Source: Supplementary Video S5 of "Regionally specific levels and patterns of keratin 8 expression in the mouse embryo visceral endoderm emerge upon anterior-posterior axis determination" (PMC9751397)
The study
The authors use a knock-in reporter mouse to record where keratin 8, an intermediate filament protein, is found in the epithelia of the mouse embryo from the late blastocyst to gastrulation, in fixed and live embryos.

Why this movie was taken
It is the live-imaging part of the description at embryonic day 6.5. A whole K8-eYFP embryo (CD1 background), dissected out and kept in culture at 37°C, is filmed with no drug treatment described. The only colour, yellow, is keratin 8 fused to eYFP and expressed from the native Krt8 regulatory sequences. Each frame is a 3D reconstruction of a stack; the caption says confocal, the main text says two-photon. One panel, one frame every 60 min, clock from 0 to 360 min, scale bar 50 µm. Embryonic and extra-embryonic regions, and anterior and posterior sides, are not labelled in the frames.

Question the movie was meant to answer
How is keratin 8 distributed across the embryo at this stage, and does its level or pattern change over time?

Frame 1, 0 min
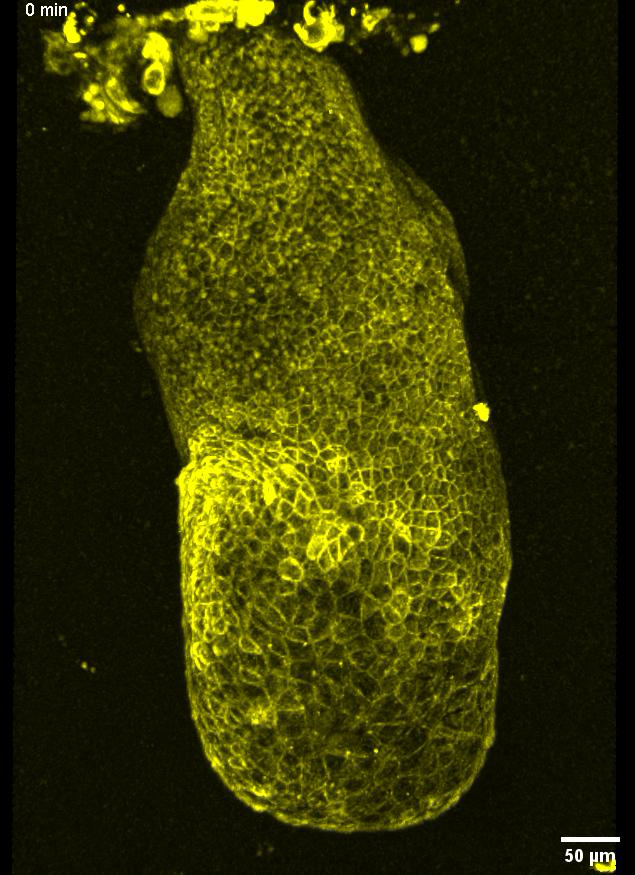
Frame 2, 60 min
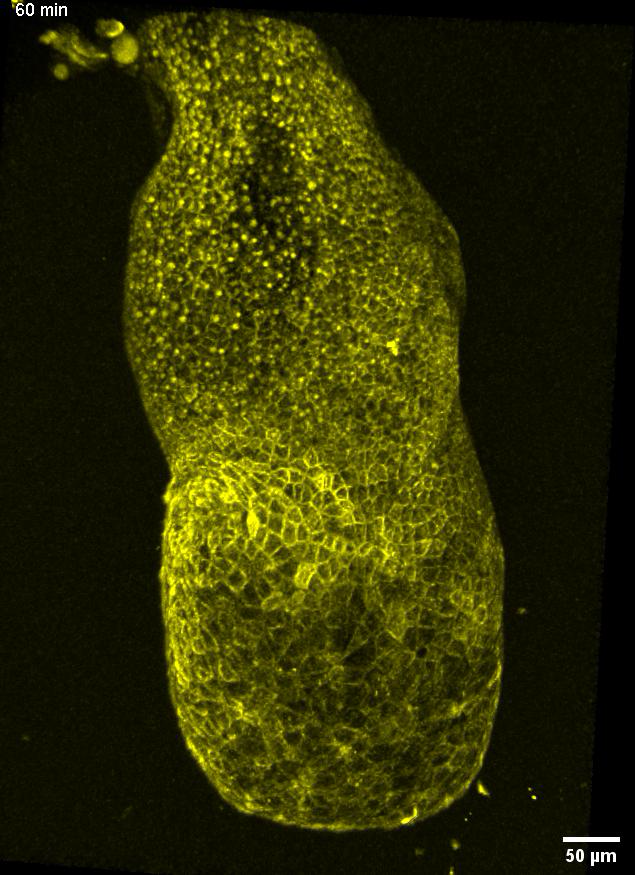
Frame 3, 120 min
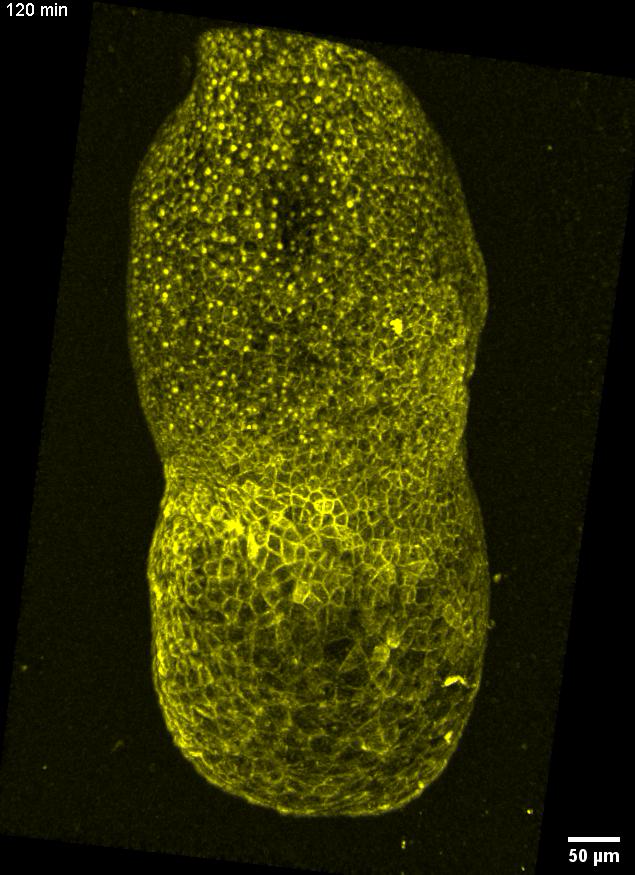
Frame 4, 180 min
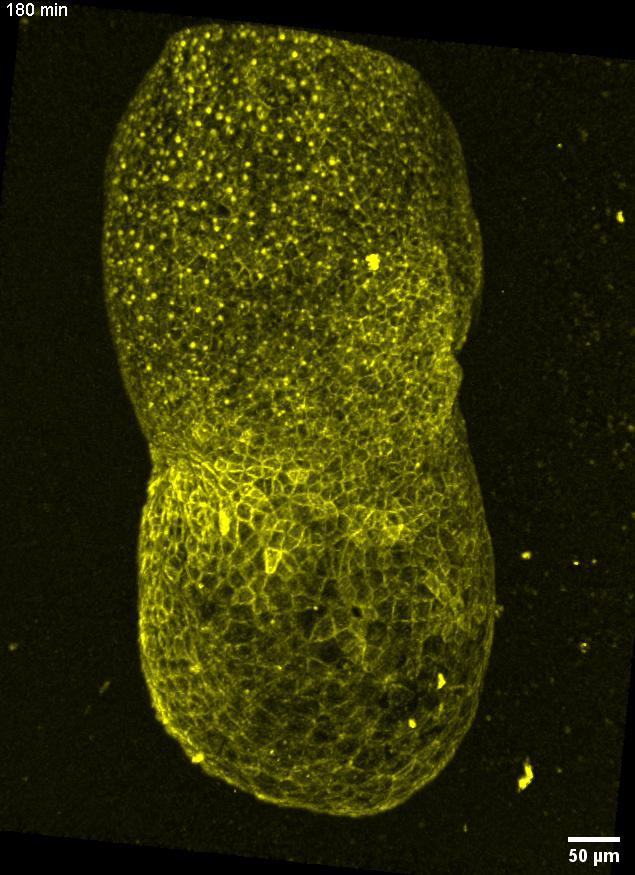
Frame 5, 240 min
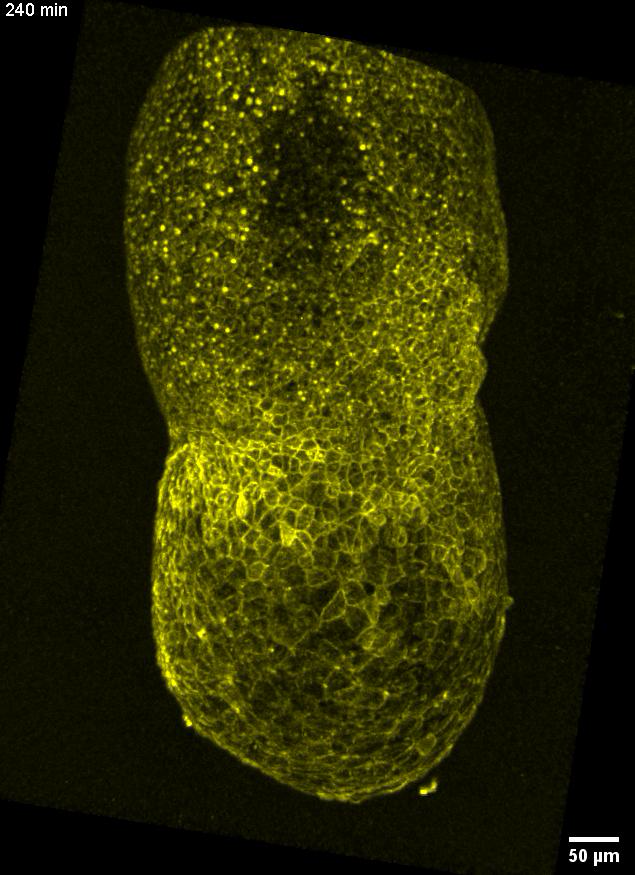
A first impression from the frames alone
High keratin 8 comes hours before compaction in two cells, but not in a similar neighbour. Seen: the pair is filled with keratin 8 at 60 min, and two cells with similar spacing are probably the same pair at 0 min. Apart from one frame in which the distal cell is outlined rather than filled, they stay enriched until 240 min, then both compact. The third enriched cell keeps its position relative to the proximal one to 240 min but fades without compacting. Inference: persistent high keratin 8 could mark stressed or outcompeted cells before they leave, while transient enrichment resolves. Only three cells are involved, so this is a hypothesis.

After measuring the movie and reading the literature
Two keratin-rich embryo cells later shrink to dots
In one cultured mouse embryo, two of three tracked surface cells unusually rich in keratin 8 stayed bright for about three to four hours and then shrank to bright dots, but the third, said to fade, stayed bright to the end, so keratin 8 level alone did not tell them apart.

The test that would decide this, loss rates of high- and low-keratin cells in several embryos with a death marker, cannot be run on this film. What remains is two of three tracked cells in one embryo.

The visceral endoderm covers the mouse egg cylinder. Near the embryonic/extra-embryonic border of a cultured E6.5 embryo, a few cells are rich in keratin 8. The first reader proposed that two stay enriched and then compact, while a third fades and survives.

The pair holds. The proximal cell keeps a centre-to-surroundings ratio of 1.62-1.84 from 0 to 240 min and the distal one 1.82-2.19, against a 95th percentile of 1.48-1.62 for random nearby points. Distances change smoothly and patch matching agrees within about 4 µm after the first hour; the 0 to 60 min link is less secure. Between 240 and 300 min the proximal cell loses almost half its area, and the distal one becomes a dot inside a rosette of neighbours. The proximal cell is lost at 360 min.

The contrast fails. The third cell, at a nearly fixed 84.5-87.5 µm from the distal cell after 60 min, dips to 1.64 at 180 min but is 2.25 at 360 min, and automatic tracking gives the same course. It becomes smaller but not clearly a dot. Eight other bright spots tracked from 60 min gave no such dot, though several are cell borders rather than filled cells. Fates of dim cells were not scored.

The simplest reading is that the two cells were already abnormal or leaving, and dense keratin accompanies a slow contraction. Geometry may add to the brightness, because these are partly saturated 3D renderings. Death, extrusion, stress and competition are untested.

Other live movies do not repeat it. Video 6 has a body already compact at the start and still present three hours later. Video 2 has a small border body that rounds over two hours, with no earlier stage seen.

The paper reports regional keratin levels, not these cells. Supplementary Figure S2B shows stills of this film, and its 300 min panel lacks the rosette and resembles the movie's 240 min frame, so clock times are uncertain by about an hour. The nearest known result is keratin accumulation in RasV12 cells that are then extruded in culture. Frames every few minutes with nuclei and a caspase reporter would settle the fate of these cells.

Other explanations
1. Chance and selection (about 20%). For: cells were chosen knowing they compacted, in a region the paper says has denser, more diffuse keratin; T is enriched without clear compaction; 0 of 8 other bright spots gave a dot. Against: P and D are the most clearly filled bodies near the border and both compact.
2. Apparent concentration by geometry (about 12% as the whole account; likely contributes otherwise): a tall, narrow or contracting cell looks brighter in a projection. For: saturated 3D rendering, P is narrow, D's ratio rises from 240 min. Against: D is already enriched while broad (345 µm² at 60 min).
3. Stressed or outcompeted cells raise keratin 8 before removal, the reader's proposal (about 8%). For: the sequence in two cells; keratin accumulates in cultured oncogenic cells before extrusion. Against: no marker, no loss-rate comparison, T does not fit.
4. Mitotic rounding (about 3%). For: bright rounded bodies. Against: enrichment for hours, no daughter pair seen.
5. Mistaken identity across hourly gaps (about 2% after 60 min; higher for 0-60 min). For: modest patch correlations, P lost at 360 min. Against: smooth distances and small errors after 60 min.

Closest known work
PMC5345014 (passages on keratin opened) is nearest: keratin 5+8, plectin and tubulin accumulate in RasV12-transformed cultured cells surrounded by normal cells, which are apically extruded; plectin knockdown reduces the accumulation. Same: keratin enrichment in a cell before removal. Different: oncogenic cultured cells with perturbation. Left as new: only two wild-type visceral endoderm cells in one embryo, enriched for hours before shrinking, removal not shown.
PMC9751397 (source, opened): same movie, regional keratin levels only, no cell fates.
PMC5040977 (abstract only): keratins rise in stressed tissues; no single-cell fate.
Searches 25-28, 31-33 and 37 found no report of high keratin 8 before loss of visceral endoderm cells.

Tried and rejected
Tests that could not be run: loss rates in high- and low-keratin cells in several embryos, nuclei or depth, death and stress markers. An attempt in this movie tracked 8 other bright and 8 dim spots. No dot appeared at the 8 bright ones, but several are borders; images of the dim ones were not drawn, so their fates are unscored. Some dim tracks rose (up to 1.92), one of them close to D's rosette.
A compact spot low on the left (300-360 min) could be a compaction without earlier enrichment, which would count against the idea. It was a small spot at 180-240 min, but tracking back was weak (NCC 0.50-0.57), so it stays unresolved.
Video 6: a border body compact at 0 min (69 µm², ratio 3.05) persists to 180 min (1.84); area at 180 min is unusable because the scale bar halves. Video 2: a saturated border body shortens from 18.3 to 9.7 µm over 120 min; about 50 µm², possibly debris, no earlier stage seen. D's half-height area at 300 min merges with rosette arms, so 75% core area was used.

